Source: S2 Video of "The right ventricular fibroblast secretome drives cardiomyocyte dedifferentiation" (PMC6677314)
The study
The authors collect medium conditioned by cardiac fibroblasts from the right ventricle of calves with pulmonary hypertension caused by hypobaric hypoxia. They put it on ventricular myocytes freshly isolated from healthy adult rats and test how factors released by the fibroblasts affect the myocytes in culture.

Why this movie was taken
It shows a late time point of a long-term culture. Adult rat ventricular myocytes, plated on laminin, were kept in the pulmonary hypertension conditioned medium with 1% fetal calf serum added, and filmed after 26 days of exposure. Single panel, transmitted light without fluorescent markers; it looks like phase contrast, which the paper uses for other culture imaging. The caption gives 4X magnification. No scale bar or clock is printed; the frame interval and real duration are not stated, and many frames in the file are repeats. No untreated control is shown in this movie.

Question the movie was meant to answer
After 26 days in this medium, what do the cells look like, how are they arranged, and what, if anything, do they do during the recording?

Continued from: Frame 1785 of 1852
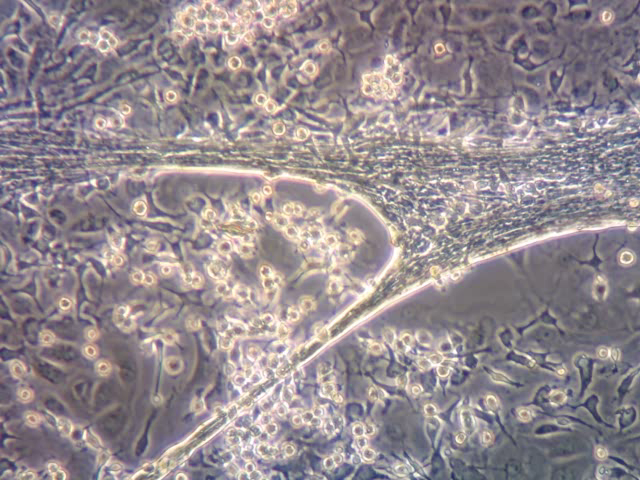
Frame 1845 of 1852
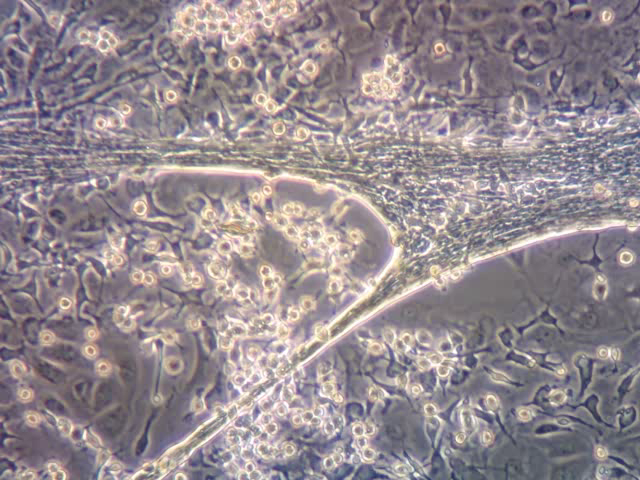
The cord has made one more strong beat and ends the recording at rest. At frame 1793 the fork is drawn far toward the broad side, exposing the same rounded cell. By 1805 only about a tenth of that pull remains, and the cord is at rest from 1813 through 1845.

If the traces near 1693 to 1725 mark a beat, the last two cycles were about 92 and 100 frames, a little longer than the usual 84; otherwise the cord paused for 192 frames. I favour the beat, so the myocyte-derived pacemaker probably kept running to the end with modest variation.

After 26 days, then, this culture holds a branching cord that still contracts spontaneously and as one unit, probably through coupled myocyte-derived cells, among spread and rounded cells that do not visibly beat. Without markers or a control, neither cell identity nor the conditioned medium's contribution can be settled here.

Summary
The culture holds a branching cord of aligned, packed cells, loosely attached near its fork, among spread, spindle-shaped and rounded cells. Coupled myocyte-derived cells in the cord probably fire spontaneously, release calcium and shorten together; calcium removal and elastic recoil of the stretched strand, arm and matrix would then relax it.

The cord pulled toward its broad side twenty times, starting at about frames 73, 145, 213, 277, 361, 445, 501, 585, 669, 753, 861, 945, 1029, 1117, 1201, 1329, 1413, 1497, 1601 and 1793. Traces at 1693–1725 probably mark one more. Each return ended at essentially the same rest position, without slackening.

Ten of the eighteen cycles through 1601 lasted 84 frames; the range was 56 to 128. One beat came early (501) and three came late (861, 1329, 1601), but I saw no long arrest. Repeated and skipped images limit timing and probably explain the smaller pulls at 277, 361, 753, 861 and 1413. I saw no lasting weakening: the pulls at 1201, 1513 and 1601 were strong.

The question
Partly answered. After 26 days no classic rod-shaped myocytes are obvious. Elongated cells form a thick, branching, taut cord, with flat, spindle-shaped, star-shaped and clustered rounded cells around it (frames 9, 441, 1845). The cord contracts repeatedly and as one unit: pulls at 73, 157, 585, 945 and 1793, each followed by full relaxation, show this clearly, while dish-attached neighbours beside the fork stay still. No stimulation is described, so the beating is probably spontaneous. The caption of the paper's other movie says that serum-free or control-calf medium does not cause robust dedifferentiation, but no such culture is filmed. This movie does not show which cells are myocytes, the true rate, or whether the conditioned medium, the serum or time in culture produced this state.

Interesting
1. The broad side shortens by roughly 8 per cent in a full beat while the upper strand lengthens by about 7 per cent, so the contractile cells in view probably lie in the broad side. A fan of elongated cells at the strand's far end shifts slightly the opposite way in every beat, as if a second, synchronised group pulls beyond the view. Moderately sure of the first, less of the second. Test with strain mapping over a wider field, then troponin, α-actinin and vimentin staining.

2. In the paper's day-4 movie, separate cells beat out of step with one another; here one cord moves together. Myocyte-derived cells may have built electrical and mechanical connections in between, but these are two different fields. The occasional early or late beat fits a wandering pacemaker better than dropped impulses, since no measured cycle doubles unless the trace near 1700 is not a beat. Low to moderate confidence. Test with connexin-43 staining over time, timed calcium or voltage imaging, gap-junction blockers, and inhibitors of HCN channels or ryanodine receptors.

3. Small rounded cells, many paired, crowd the narrow arm and the bay inside the fork. In purified adult rat myocyte cultures, small, round, phase-bright cells derived from myocytes gather on the flat layer and can form spheres that beat (PMC2933247). Those here could be such cells, dividing stromal or immune cells, or detaching, dying ones; low confidence, and none beats visibly. Test with lineage tracing, c-kit, EdU, annexin V, CD45 and stromal markers, plus long time-lapse.

